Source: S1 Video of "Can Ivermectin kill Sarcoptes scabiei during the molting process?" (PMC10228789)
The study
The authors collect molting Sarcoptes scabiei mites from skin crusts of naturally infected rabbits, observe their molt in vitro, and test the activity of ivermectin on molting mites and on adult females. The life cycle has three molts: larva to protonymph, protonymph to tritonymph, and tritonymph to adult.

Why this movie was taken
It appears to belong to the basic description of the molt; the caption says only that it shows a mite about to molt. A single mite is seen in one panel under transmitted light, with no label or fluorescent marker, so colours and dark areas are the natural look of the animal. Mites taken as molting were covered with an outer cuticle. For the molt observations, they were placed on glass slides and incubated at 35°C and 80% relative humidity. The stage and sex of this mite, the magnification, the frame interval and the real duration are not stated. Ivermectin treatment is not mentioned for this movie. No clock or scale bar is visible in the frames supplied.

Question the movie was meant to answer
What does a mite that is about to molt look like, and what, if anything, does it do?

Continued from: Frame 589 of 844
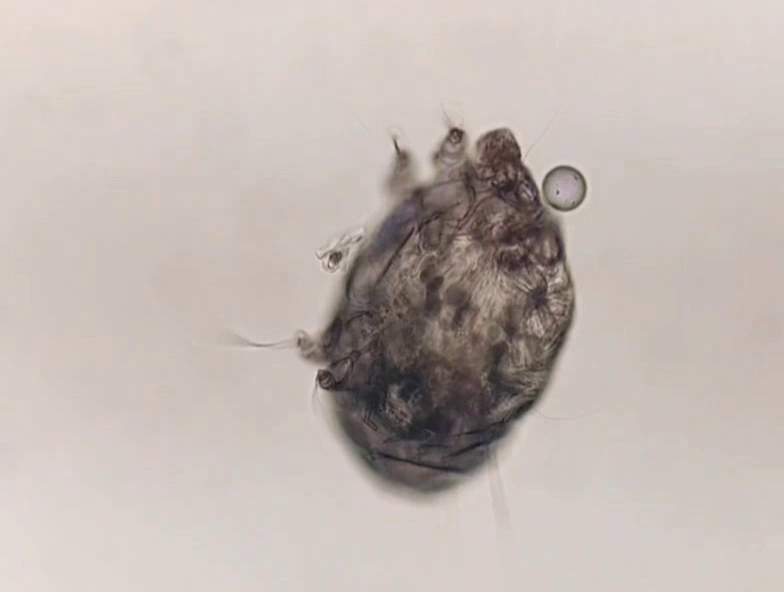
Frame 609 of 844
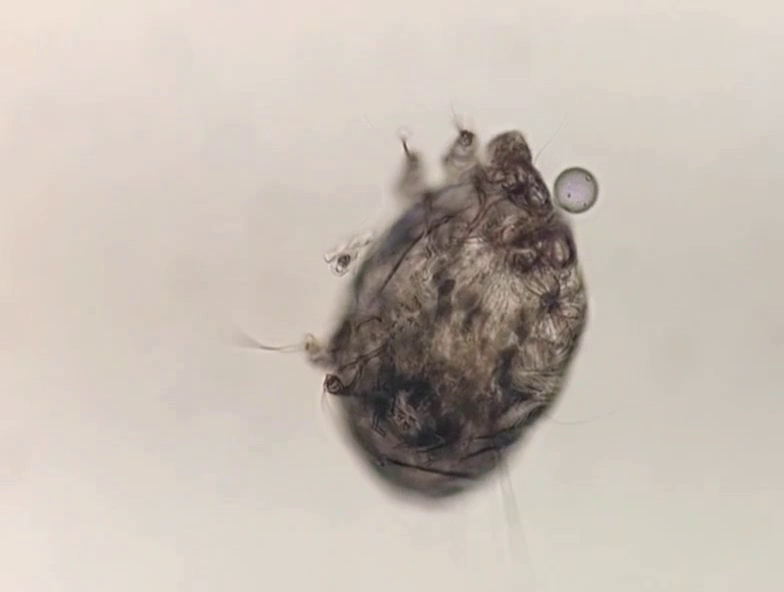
The mite makes no leg stroke inside its closed covering, but its outline changes slowly. The mouthparts, front legs and hind stumps move with the debris apart from a slight turn of the whole view, while the rear flank opposite the stumps swells outward by about 2% of body width. The rosette and the ridges on that flank move out with it by a similar small amount, so the edge is not merely blurring. A slight roll or tilt of the trunk is the simplest cause. A slow rise in body-fluid pressure or relaxing of body-wall muscle could also push the flank out, but no other part is seen straining. The rear crease reads as a longer, more continuous line without gaping, which is a fold seen better and not a spreading split.

The rosette sharpens further, with lines reaching its dark centre from nearly all sides, while a separate bundle of fine, curved ridges lies behind it. Ridges running in different directions around a fixed point fit pleated cuticle held down by a muscle or strut attachment, although the anchor itself is not resolved. The centre neither sinks inward nor pulls its lines tighter, so a local contraction is not shown.

The granular patch moves by less than 1% of body length within its dark surround, so gut movement is not shown either, and life remains unproven.

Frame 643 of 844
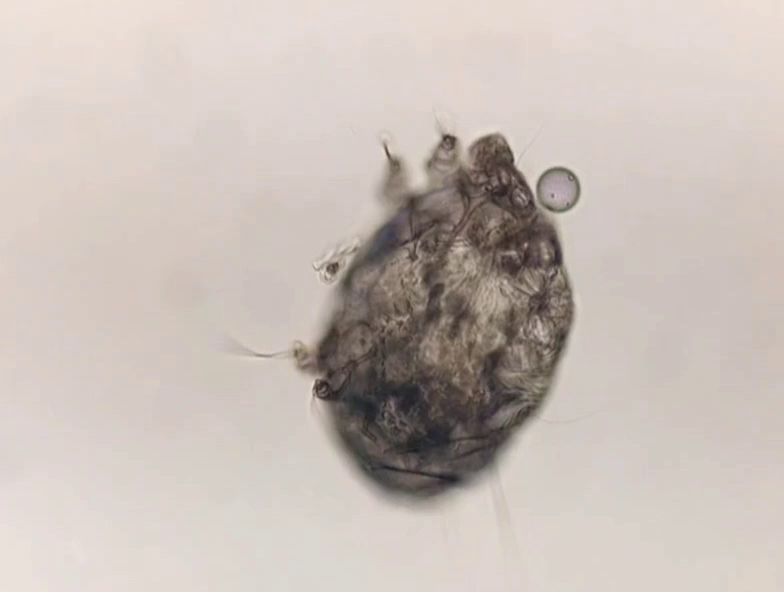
The mite remains quiescent inside its closed covering. The mouthparts, front legs, hind stumps, bubble and debris drift and turn slightly as one, and the rear crease does not gape, so neither a leg stroke nor a split is shown.

A change of focal depth exposes the front-leg supports. Behind the mouthparts, the forked strut sharpens into a Y with a stem, supporting the fused first-leg apodemes. Beside it, a shorter strut from the second-leg region ends in a small hooked tip, while the long diagonal line on the flank fades. The two therefore lie at different depths, and that outer line may be a body-wall fold and not, as I suggested, the second-leg apodeme.

A rounded outline with a central dot appears near the hind stumps, probably a bristle socket or leg base. The rosette's centre darkens, then softens without drawing its lines inward, again as focus would cause. Neither contraction nor gut movement is shown, and life remains unproven.

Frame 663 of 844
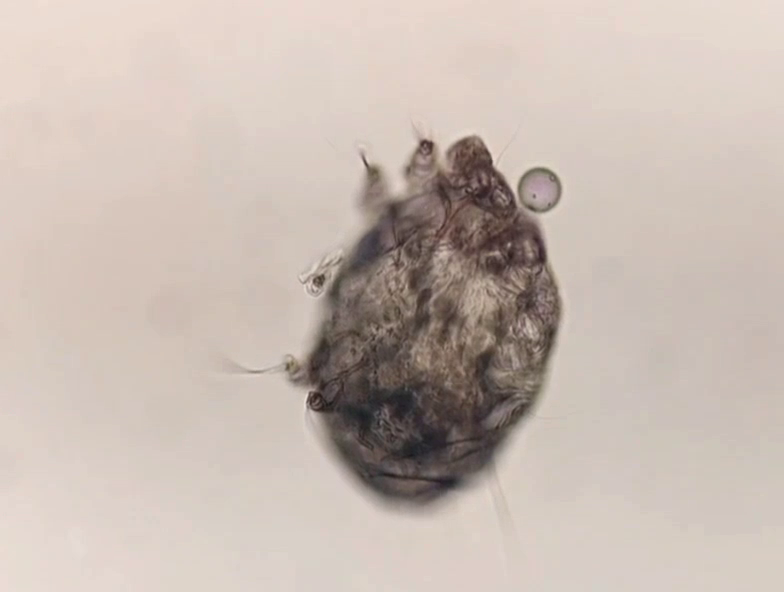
The mite remains quiescent inside its closed covering. Mouthparts, legs, hind stumps, bubble and debris all turn through the same few degrees, which accounts for their different shifts without a body bend or leg stroke. The rear crease keeps its shape, and although the rosette softens with focus, it does not tighten, so no contraction is shown.

The Y-shaped strut and the loop at the rear stump stay visible as a single set. Apodemes are ingrowths of the cuticle, renewed at each molt in arthropods generally, so a well-formed next stage might show a second set; none is resolved here, though new struts could be pale or hidden in the dense body.

The front legs look paler than the trunk. In mites, tissue can withdraw from the old legs before shedding, so they may be partly empty sheaths, but thin living legs would also transmit more light. Life remains unproven.

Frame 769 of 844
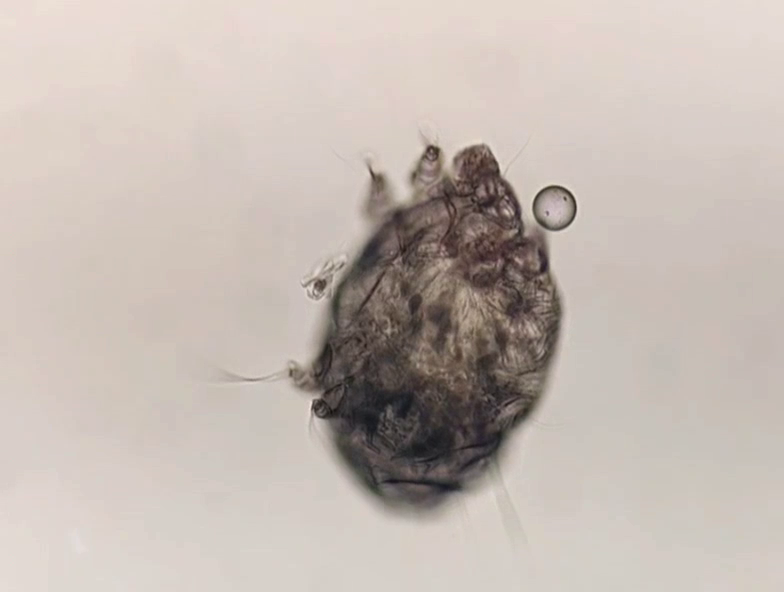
The mite makes no leg stroke and its covering stays closed, but its trunk rolls slowly toward the hind-stump flank. The mid-body dark patches, the rosette and the pale fan all slide that way by about 3–4% of body length, while the two front legs and the stumps keep nearly the same spacing. Over the same period the shoulder opposite the extended legs shifts backward, a notch opens between it and the mouthparts, and the rear flank draws in by about 2% of body width. The notch and shoulder had shown the opposite change at the start of the movie. Surface lines, gut contents and outline would hardly move together if only the gut were churning, so a roll of the whole trunk fits best. It is smooth and gradual. Slow muscular flexing is possible, but so is passive tilting in the fluid.

Midway the bubble slips abruptly away from the mouthparts by roughly a third of its own width, most of that within a few dozen frames, and then starts back. The mouthparts and debris do not jump with it, so the head is not retracting. The rolling shoulder may have nudged the bubble loose, or it may have slipped by itself.

The paired terminal bristles are clearer. No second cuticle or folded new legs are resolved, and life remains unproven.

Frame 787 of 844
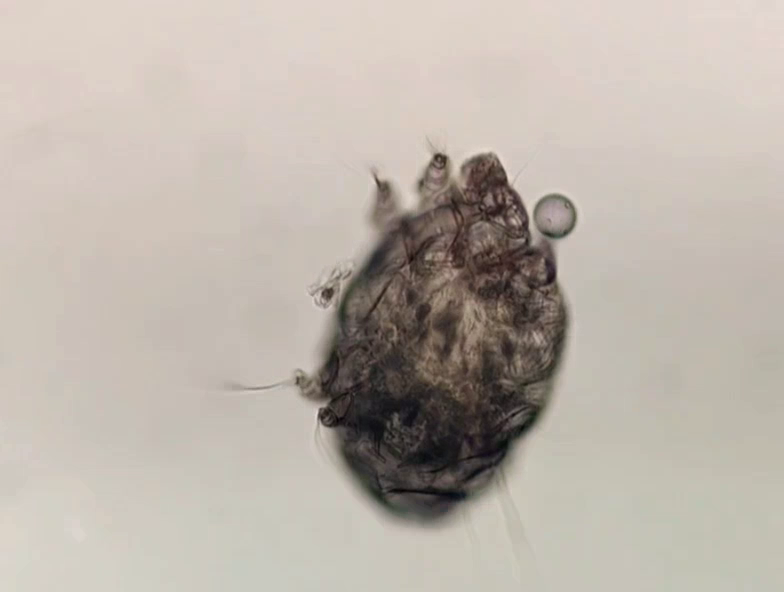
The mite remains without leg strokes inside its closed covering, and the slow roll of its trunk nearly pauses. The oval dark patch and its neighbours now keep nearly the same distance from the hind stumps as the whole animal drifts, while the pale fan still creeps by about 1% of body length in the same direction as before. The change is smooth, without a twitch or rebound, which does not decide between passive tilting and a slow, sustained pull. The mouthparts and front legs make no stroke, and the rear crease does not gape. The bubble slides back toward the shoulder.

The rosette and the fan soften together while the curved outline of the shoulder structure and the hind-stump bristle stand out more. This is mainly a change of focal depth, not slackening of the cuticle. The shoulder structure bulges at the body margin, where a front leg base belongs, which slightly favours the current stage's own leg over a folded new one.

No second cuticle is resolved, and life remains unproven.

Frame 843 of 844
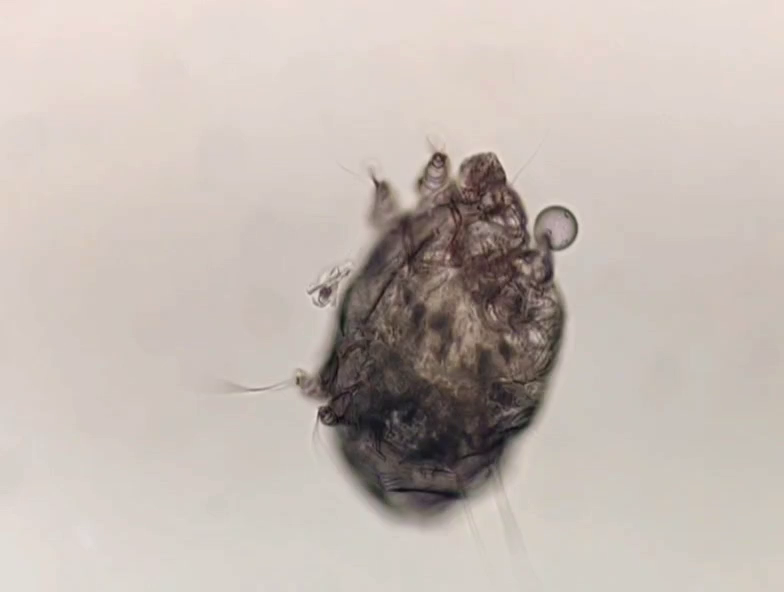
The mite ends the movie inside a closed covering, with no leg stroke and no split at the rear crease, but its trunk is still slowly rolling. The dark patches slide about 1% of body length and the fan about 2% toward the hind-stump flank, while the opposite rear flank draws in by about 1.5% of body width. The legs and stumps hold their places. Patches and surface lines moving the same way fit a roll of the trunk, not gut churning.

The shoulder structure opposite the extended legs shows a short, pale tip projecting beyond the body margin to the bubble's edge, with curved rings behind it. A similar tip lay against the bubble in the first frames and then sank from view, so the roll has probably brought it back. It is probably a foreshortened front leg of the current stage, since a new leg would lie folded under the old skin. The bubble slides rearward onto the tip, so the leg need not have moved by itself.

Overall, the mite neither walks nor begins to shed; it only rocks slightly and slowly. That fits premolt quiescence, in which arthropods generally remodel muscle and cuticle out of sight, but no second cuticle or new legs were resolved. The rocking could be weak muscle activity or passive tilting. The molt therefore rests on the authors' label, and life remains unproven.

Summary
A *Sarcoptes* mite grows by replacing its cuticle. In arthropods generally, the epidermis detaches from the old cuticle, secretes a new one beneath it, and muscle effort and body-fluid pressure later split the old skin. This movie covers 844 frames of unstated duration and shows none of that splitting. From frame 1 to frame 843 the mite stays enclosed, with no definite leg stroke or gaping crease. A turn of about 8 degrees is shared with nearby debris, so it is not locomotion.

The trunk is not perfectly still. Within a nearly fixed frame of legs, stumps and mouthparts, surface lines and internal patches slide one way (frames 1–240), partly back (480–560), out again (560–640) and then back by up to about 7% of body length (700–843). The flank opposite the stumps moves out by about 4% of body width (565–615) and later draws in (720–843). A shoulder tip is visible at the start, lost, and visible again late. This smooth rocking is most likely a small roll and tilt of the trunk, whether passive or muscular.

Changing focus exposed the working anatomy: ringed front legs with stalked pads, a Y-shaped strut that is probably the first-leg apodemes (frames 413 and 643), and pleated cuticle around a fixed point (589–609). Two hind stumps with bristles on one flank suggest four leg pairs, so probably a nymph if the premolt label is right (481–541). Neither gut activity nor life was shown.

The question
The movie answers this partly. It shows what the authors call a mite about to molt: a closed, rounded body with short legs still extended and an opaque, mottled interior (frames 1, 201, 541 and 843). What the animal does is very little: no walking, splitting or emergence, only a slow, slight rocking of the trunk. That fits premolt quiescence, but a resting or weakened mite, or a dead one tilting in fluid, could look the same. The defining feature, a new animal beneath an outer cuticle, is not resolved in any frame. The pale rim (frame 75) and flank creases are ambiguous, and some creases are probably apodemes or ordinary folds. The molt diagnosis therefore rests on the authors' label.

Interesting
1. Only one set of leg apodemes is visible (frames 413–663), and the legs look paler than the trunk. New struts may be absent, untanned or hidden, and tissue may have begun withdrawing from the legs. Confidence is low, because thin living legs also transmit light. Focal stacks or electron-microscope sections of timed mites would reveal any second cuticle.

2. Fine lines form a rosette on one flank (589–609), probably pleats puckered around a muscle attachment. If so, the anchor may have to be rebuilt at the molt. Confidence is moderate for pleats and low for muscle. Phalloidin staining with cuticle imaging would test it.

3. The trunk rocks to and fro while the legs stay put. Late on (700–843) internal patches and surface lines slide toward the stump flank, the opposite shoulder shifts back, and a pale tip, probably a foreshortened current leg, comes back into view; the bubble beside it slips abruptly at 717–719. The mite may be flexing weakly, or shifting inside a loosened skin, but the outline and leg tip changing together favour a roll of the whole trunk. Confidence is moderate for a real tilt and low for muscle; a change in viewing angle is not wholly excluded. Fixed-focus, timed recording on a fixed mount with gentle touch, beside a killed mite and followed until the skin splits, would separate these.

